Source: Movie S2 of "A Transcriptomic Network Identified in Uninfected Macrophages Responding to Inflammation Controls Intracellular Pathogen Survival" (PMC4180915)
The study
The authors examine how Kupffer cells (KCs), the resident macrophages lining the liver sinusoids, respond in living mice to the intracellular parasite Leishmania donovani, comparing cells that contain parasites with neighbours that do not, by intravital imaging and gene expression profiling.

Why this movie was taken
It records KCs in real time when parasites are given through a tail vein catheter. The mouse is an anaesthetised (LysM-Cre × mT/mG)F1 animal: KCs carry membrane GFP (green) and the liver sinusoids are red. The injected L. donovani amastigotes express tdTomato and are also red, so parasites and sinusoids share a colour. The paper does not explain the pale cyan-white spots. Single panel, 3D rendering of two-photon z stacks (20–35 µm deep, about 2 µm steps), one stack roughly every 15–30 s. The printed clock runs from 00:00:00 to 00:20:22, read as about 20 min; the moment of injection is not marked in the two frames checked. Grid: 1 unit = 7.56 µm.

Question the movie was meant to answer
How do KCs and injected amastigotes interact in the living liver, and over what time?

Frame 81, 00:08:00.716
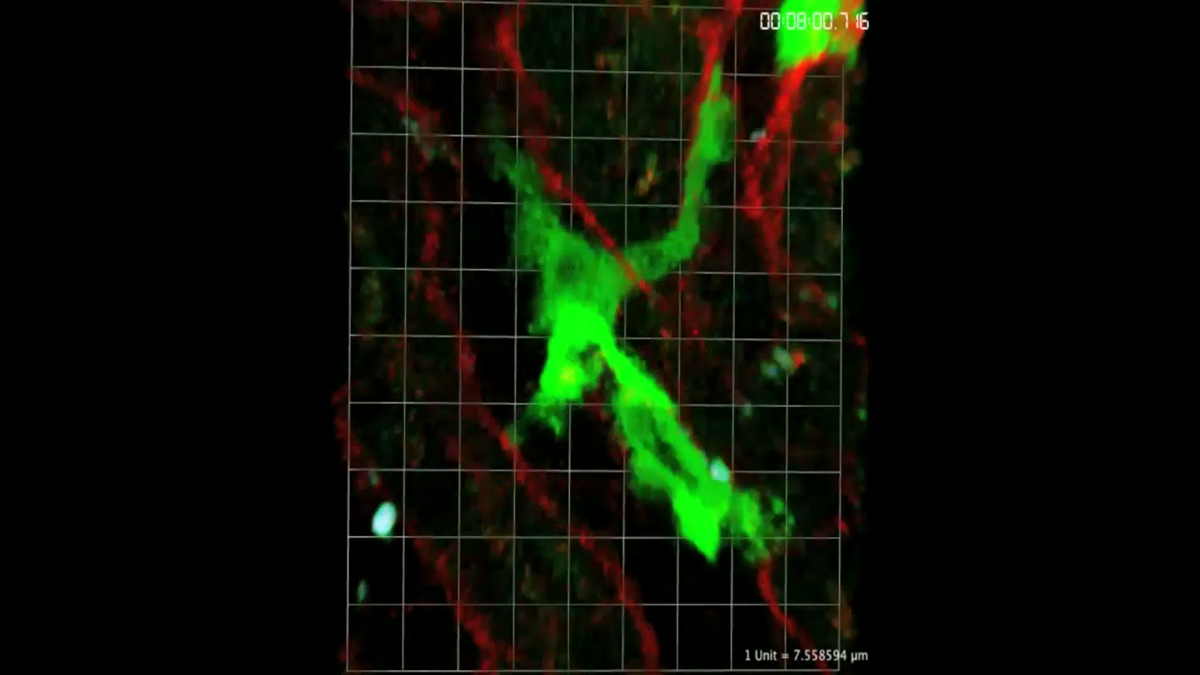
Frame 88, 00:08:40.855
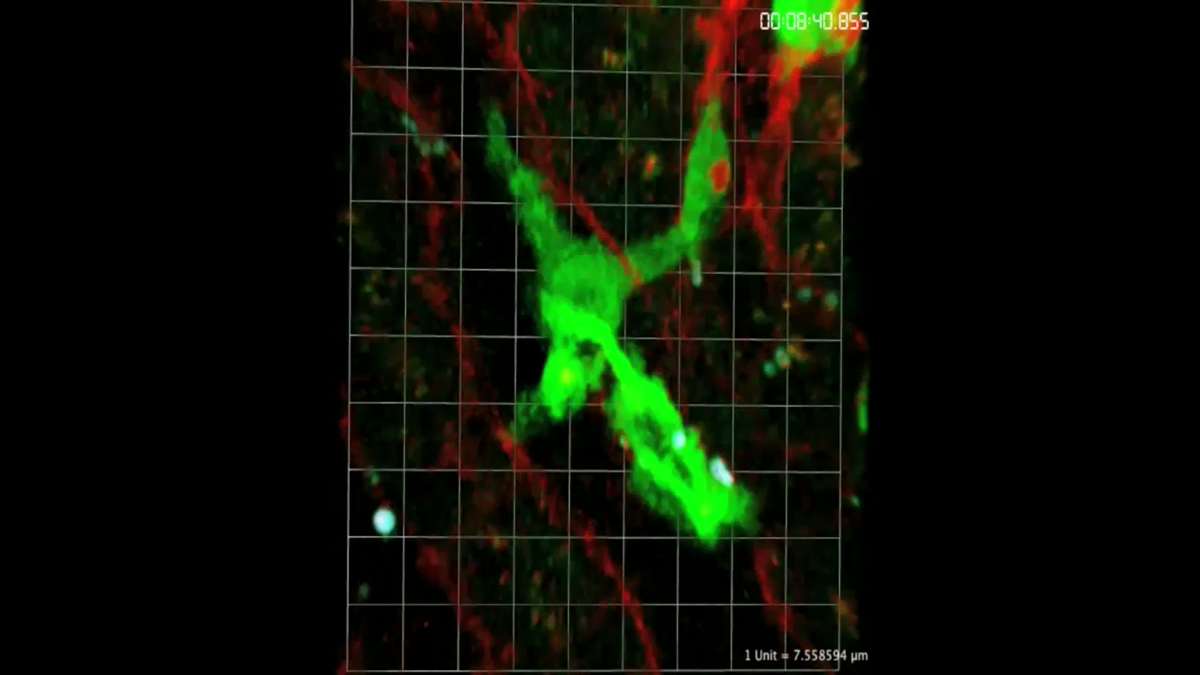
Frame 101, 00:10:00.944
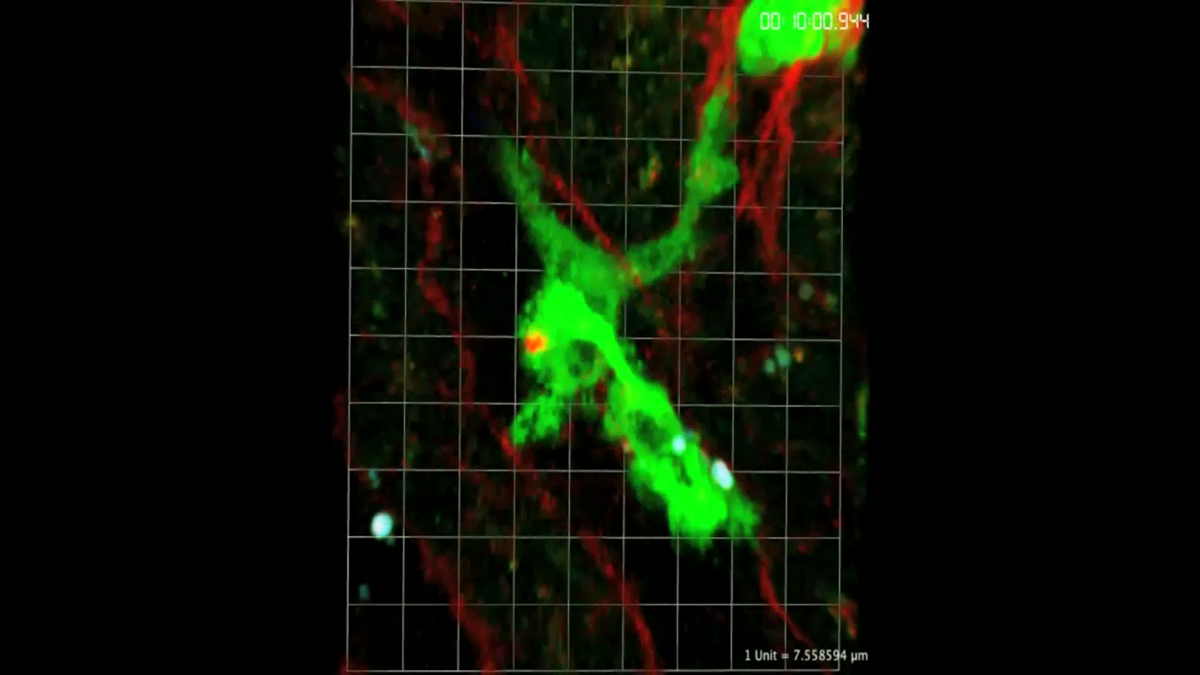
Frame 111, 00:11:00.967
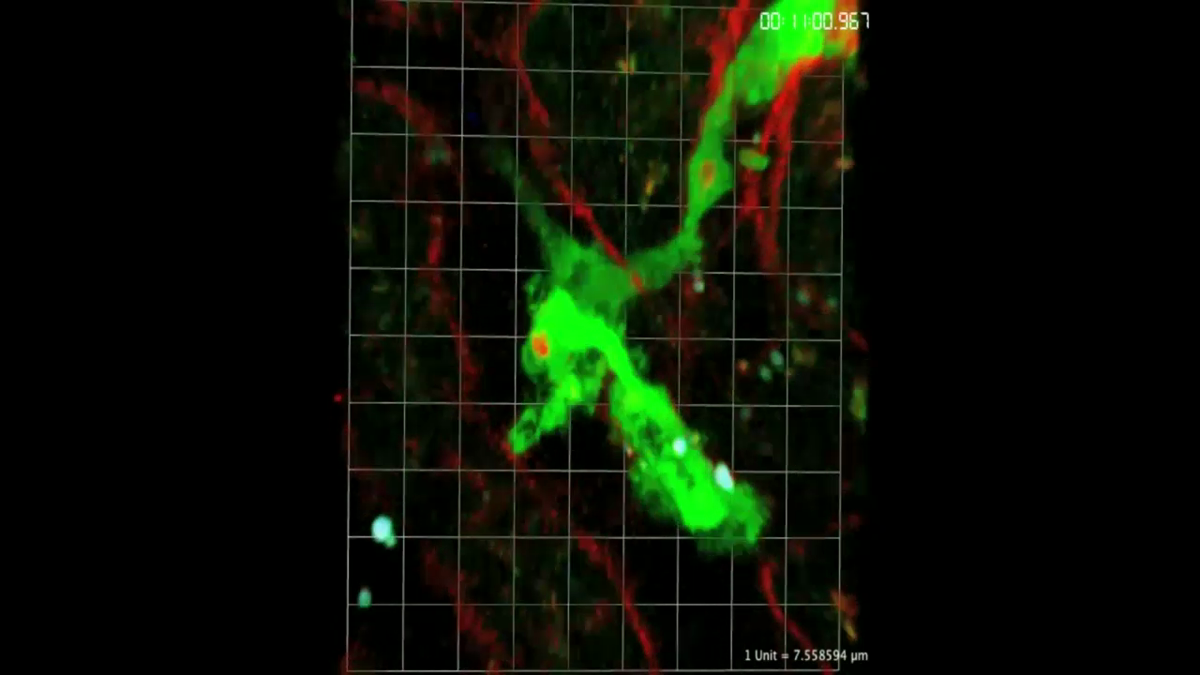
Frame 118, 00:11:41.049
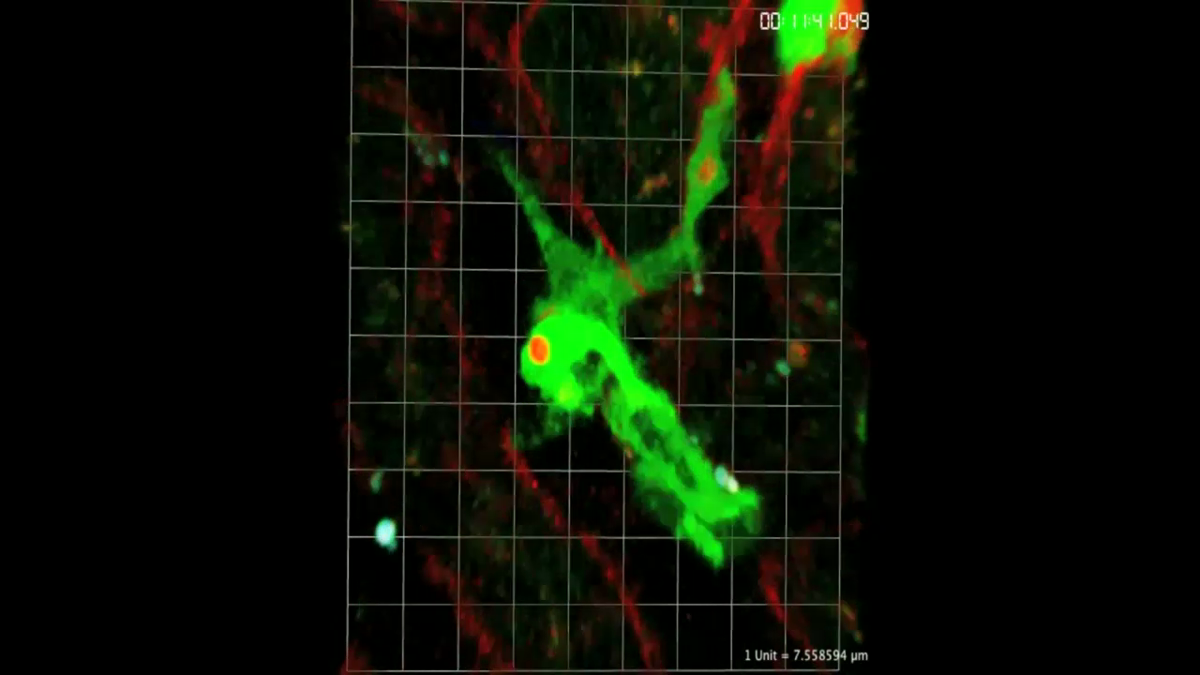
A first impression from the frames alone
The Kupffer cell brings membrane out to a nearly stationary particle and surrounds it within about 40 s. At 9:40 a tdTomato-positive body lies almost bare against the flank. At 10:00 membrane GFP flanks it on both sides, and by 10:20 GFP lies on every visible side while the particle has barely moved. This fits an actin-driven phagocytic cup, not a particle sinking in. The notes record the flank bulging at 9:20 and an earlier oval touching within about 5 µm at 8:20, so a first brief contact may have primed the site. Priming is a guess, and so is parasite identity.

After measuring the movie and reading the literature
Liver macrophage wraps a parasite-sized particle within 40 seconds
In one event in one cell, a resident liver macrophage pushed its membrane about 4–5 micrometres outward around a red, parasite-sized particle that itself moved less than a micrometre, surrounding it in the image within 20–40 seconds; this is ordinary phagocytosis, and the source paper shows and times the same event.

What cannot be tested comes first. The movie is a rendered view with 2 µm z steps, no actin reporter, and parasites that share their colour with host membrane. Closure in depth, actin dependence and parasite identity are therefore inferred. The finding is one event in one cell, with three informative stacks.

At 9:40 a red body about 3.5 µm across rests against the flank of a Kupffer cell with its outer side bare. At 10:00 membrane GFP covers 85% of a ring around it; at 10:20 all of it, and the body is a dark hole in a bright green lobe. The body shifts about 0.7 µm in the picture plane, whereas the outer edge of the cell advances 3.9–5.0 µm, depending on threshold and drift correction. At this height none of 23 earlier two-stack intervals was as large. In 31 later stacks the ring stays at least 80% green in 29, and the particle drifts with the tissue.

Some measurements point the other way. About 4 µm higher on the same flank, the dense edge swung by up to 6.4 µm before any contact, so an ordinary ruffle could have supplied the membrane. Edge position also varies with z sampling: it fell 3.4 µm between 10:40 and 11:00. Moderately red compact blobs occur in the naive mouse at a relaxed threshold, although none passes the threshold used here, while a scale-matched control recovers this particle in 20 of 23 stacks. A second red body, on the upper arm, becomes covered too, but is undetected for three stacks, so it is a candidate repeat only.

Membrane reaching out around the particle remains the best reading, at about 70%. Local priming does not: there is one pair of contacts, the edge hardly moved between them, and both ovals could be one parasite. Of two red arrivals at the flank, one was kept and one lost.

The event is not new. The source paper states that binding was followed by complete phagocytosis within about 20 s, citing this movie, and Figure 2A prints these frames with arrows on this particle; sampling allows 20–40 s. Figure 1 describes baseline lamellipodial activity; the supplement adds no imaging. Cups, ruffles and slow sinking have been compared in detail in mouse peritoneal macrophages, lamellipodial phagocytosis in living Drosophila, and Kupffer cells have been seen engulfing B cells within minutes. What is left is a small measurement, n = 1: the membrane travels and the particle hardly does.

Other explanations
1) Projection, lobe above or below the particle (about 10%). For: rendered view; particle shrinks to 289 px at 11:00. Against: green hole with rim in most later stacks; co-moves with tissue.
2) Sinking (about 12%). For: up to 0.7 µm motion, partly inward. Against: edge passes 4–5 µm outward.
3) Ordinary ruffling that happened to enclose an adhering particle (about 25%, compatible with phagocytosis). For: edge swings up to 6.4 µm before contact a little higher on the flank. Against: at particle height 0 of 23 prior intervals were as large.
4) Host tdTomato debris or blood cell rather than parasite (about 12%). For: shared colour; a relaxed threshold (R>150) finds 99 compact red blobs in the sampled naive stacks, most of those listed in early stacks where sinusoids are bright. Against: at R>200 the naive movie gives none, and the same filter on the main movie reduced to naive scale still finds this particle in 20 of 23 stacks.
5) 8:20 oval and 9:40 particle are one parasite, lost and re-caught (perhaps 30%); size and brightness cannot separate them.
6) Repeated frames or encoding (<2%): stacks de-duplicated.
Rivals overlap and do not sum to one.

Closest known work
PMC4180915 (source, opened): the same event in the same frames; nearest known. Left over: only the measurement that the edge moves 4–5 µm while the particle moves under 1 µm (n = 1).
PMC7948798 (opened, excerpts): mouse peritoneal macrophages in vitro; Fcγ-receptor cups in 2–3 min, CR3 ruffle-like cups, slow sinking in 10–25 min. Same contrast; different target and setting.
PMC8191298 (opened, excerpts): commentary on that paper.
PMC7262594 (opened, excerpts): Drosophila 'lamellipodial phagocytosis' in vivo; same style, different host and target.
PMC5048169 (opened, excerpts): Kupffer cells engulf antibody-coated B cells within minutes in vivo; different target.
PMC2837408 (opened, excerpts): same group and infection, granuloma stage.
PMC4912690 (search result only): corpse engulfment primes Drosophila macrophages; a whole-cell effect.

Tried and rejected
Fixed-frame registration locked on the static grid and gave a false zero drift; replaced by template tracking and cyan landmarks. Template scores are 0.6–0.8 around the event and fall below 0.4 late; template x-drift of early stacks (about 8 px) is not seen in the left cyan spot, so edge results are given with and without it. First arm-particle ring measure picked up sinusoid and spanned different objects; repeated on a tight crop it gives 17%, 78%, 92% at 8:20, 8:40, 9:00, no detection for three stacks, then 100% from 10:20; kept as a weak candidate only. The naive search needed a scale control, now run. My earlier statement that baseline ran to 8:20 was wrong: it ends at 8:00.

